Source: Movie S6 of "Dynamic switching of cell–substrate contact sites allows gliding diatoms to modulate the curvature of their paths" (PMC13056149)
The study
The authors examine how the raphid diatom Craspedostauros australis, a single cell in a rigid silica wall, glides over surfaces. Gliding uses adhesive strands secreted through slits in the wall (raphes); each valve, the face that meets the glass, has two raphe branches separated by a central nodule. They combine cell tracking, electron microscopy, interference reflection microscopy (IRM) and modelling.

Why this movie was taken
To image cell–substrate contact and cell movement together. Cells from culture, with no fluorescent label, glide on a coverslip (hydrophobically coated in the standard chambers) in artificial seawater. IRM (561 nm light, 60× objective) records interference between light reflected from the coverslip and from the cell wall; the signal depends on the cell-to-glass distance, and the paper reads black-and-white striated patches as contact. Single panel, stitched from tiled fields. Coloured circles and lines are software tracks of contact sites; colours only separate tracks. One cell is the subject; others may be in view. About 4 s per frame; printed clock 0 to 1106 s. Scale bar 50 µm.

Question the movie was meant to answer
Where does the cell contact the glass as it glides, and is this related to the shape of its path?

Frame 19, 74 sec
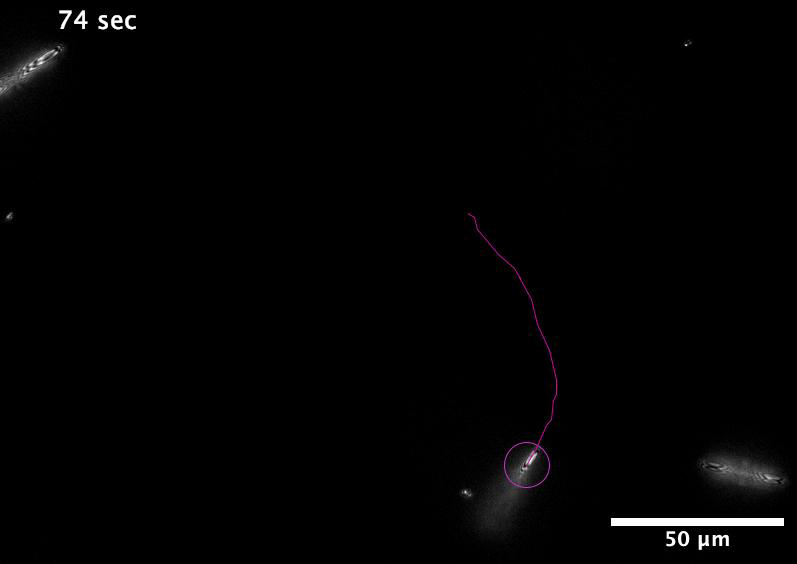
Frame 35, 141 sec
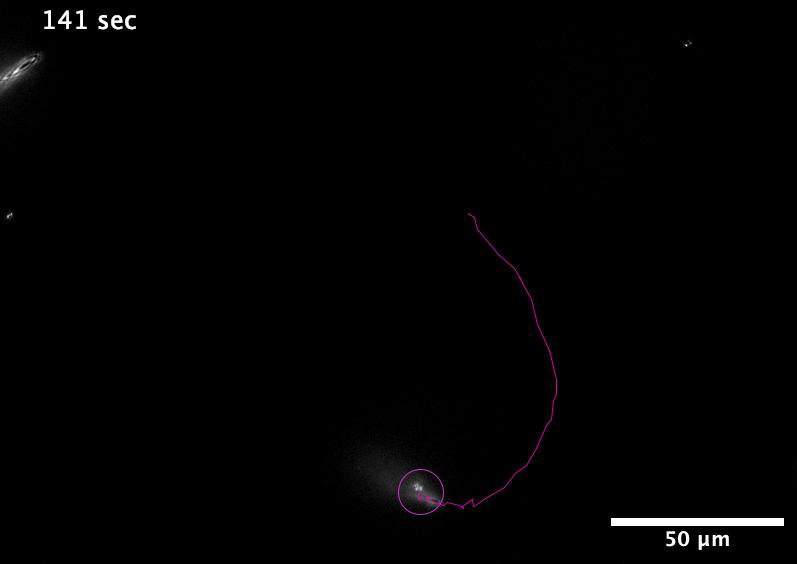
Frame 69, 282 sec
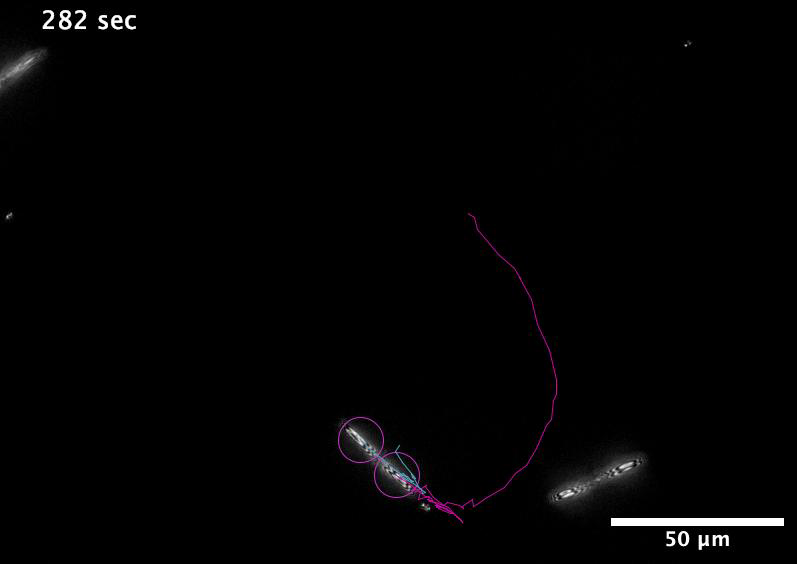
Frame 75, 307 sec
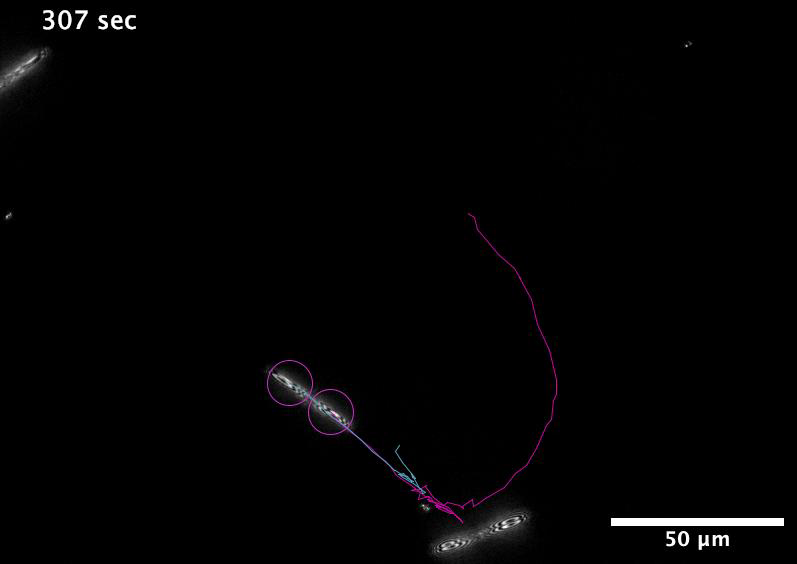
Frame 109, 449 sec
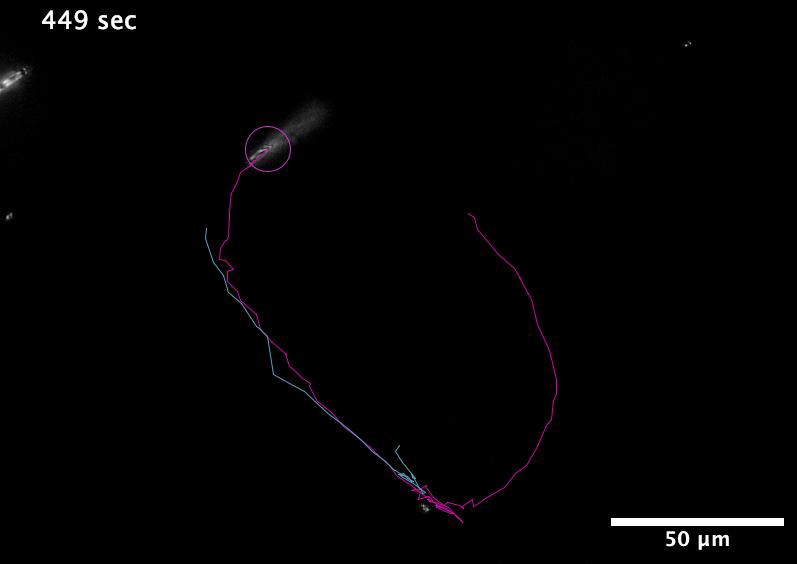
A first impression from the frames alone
Turning per second is steadier than turning per micrometre, which argues against the path simply following a curved raphe. Using the notes' measurements, the turns run at about 1.1°/s (0-74 s), 1.3°/s (74-141 s), 1.0°/s (361-449 s), 0.8°/s (540-590 s) and 1.4°/s (798-911 s). Turning per distance varies more, from about 1°/µm in the first turn to more than 2°/µm in the second interval and about 2.6°/µm in the last. When the cell slows, it keeps rotating and the path tightens. Inference: a rigid curved track would give nearly constant curvature. A rotation partly independent of gliding speed suggests a separate torque, for example off-axis strand pull or motors cycling in place. The slow straight run before 728 s is an exception, so the torque can also switch off.

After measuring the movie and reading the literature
Diatom's turning rate is not clearly steady
In one gliding diatom filmed touching the glass with one end, turning per second varied as much as turning per micrometre, so this movie gives no good reason to add a steady turning force to the known idea that the cell follows or pivots on its curved glide slit.

First what is missing. The claim of a separate torque needs the active raphe segment or motor activity against turning, and rate against speed in many one-contact cells. The first cannot be run on these movies; for the second only two contact-imaged cells could be measured (S6, S7), and S6 is inconclusive.

When this diatom rests on one end, does it follow a curved raphe, or does something else swing it round? The reader's rates are real: five turns give 0.68-1.49 °/s, and the first turn tightens from 0.70 to 4.74 °/µm as the cell slows. The contrast is not. In the five turns both measures vary equally (CV 0.26 and 0.27). Stretches left out turn at 0.14-0.55 °/s. Over all 23 one-contact windows CVs are 0.66 and 0.69. Steadiness in this cell came largely from choosing intervals in which it was turning.

Rate against speed depends on the window. At 25 s rate rises with speed (rho 0.59) and the intercept includes zero. Against that, three of four 12-s measures and the selected turns give positive intercepts, and at 37 s and in the selected turns a constant rate fits better than proportionality. Debris touched in the second interval may contribute.

Other cells, one per movie: rate is the steadier measure in 1 of 3 (S4). S7 sits about 41 s on one contact turning 1°, then spins up to 59° in one frame about a point near its tip. S5 shows proportionality (rho 0.90), but it and S7 turn about a near-fixed point, so centre speed follows rotation by geometry and the driver stays open. In S4 rate falls from 7.3 to 1.2 °/s as speed rises, against both a steady rate and a fixed raphe segment. S4 and S5 do not image contact.

Seen: rate is not steady in either contact-imaged cell (0 of 2). Inferred, about 55%: the engaged raphe patch changes, with pivoting near the tip. A shorter in-focus patch goes with tighter turning (rho -0.52), a post hoc proxy in one cell. Intermittent torque or strand release is not excluded. A rigid raphe need not give constant curvature, as the paper's model lets the active segment move.

The source already plots this cell's varying 1R curvature (Fig 4C), the slow-tight relation (Fig 2D) and describes pivoting; SI Figs S4 and S7 were viewed, S8 and S9 read as captions only. PMC11962607 measured angular velocity and named a Pivot state in other species. Little is left as new.

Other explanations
1. Steady torque independent of speed (reader), about 10%. For: first turn in S6; positive intercepts at 12 s and in selected turns; better constant-rate fit at 37 s; S4 CV lower for rate. Against: 0.04-1.9 °/s (magnitude) in S6 one-contact windows; zero then 14 °/s in S7; S4 rate itself falls from 7.3 to 1.2 °/s, later 2.8.

2. Intermittent torque or pivoting on a stuck strand or hooked raphe end, about 30% as the main cause, and not excluded as a contributor. For: S7 bursts about the contact tip; S6 f35-41. Against: S5 circles steadily. These movies do not separate it from sliding along a tight hook.

3. Debris drag, about 25% as a contributor to the slow second interval only. A speck is touched and displaced and lies under the contact by f35-39. Dropping f19-41 gives rho 0.71, intercept 0.15 [-0.75, 0.61]. Cause not shown.

4. Selection and coarse averaging explain the apparent steadiness in this movie, about 80%. For: omitted one-contact stretches change the CVs to 0.56 and 0.47. Against: in S4 the rate is steadier without such selection.

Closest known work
PMC11962607 (Bondoc-Naumovitz 2025, opened by passages) is nearest apart from the source. Five species: measures tangential speed and angular velocity, reports inverse speed and curvature, and a Pivot state in which a partly adhered cell rotates about its trailing end with its own mean rotational speed. Same: rotation with little gliding is recognised. Differs: other species, no contact imaging in the passages read. Left as new: only a rate-against-speed test in contact-imaged C. australis, which was inconclusive.

PMC13056149 (source, opened): same cell, curvature trace, slow-tight relation, pivoting; no angular rate against speed found.

PMC11420354 (opened by keyword): C. australis myosins; nothing on turning in the passages returned.

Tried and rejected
Two ring detections for overlay circles failed. The first segmentation merged with drawn tracks; redone in a check, unreliable at f174-180 and after about f228, ranges not used. Axial and net, centre and contact speeds, and 12-, 25- and 37-s windows were tried and disagree on the intercept, as reported. First S4, S5, S7 masks failed and were redone; S8 masks shrank to fragments, so S8 was not measured. S7 f40-80 are not repeated frames. S7 times use the printed clock (1.46 s per frame); the legend's 0.25 fps would make S7 rates about 2.7 times lower, without changing stop against burst. S4 and S5 do not image contact. S5 after f175 dropped for poor masks.

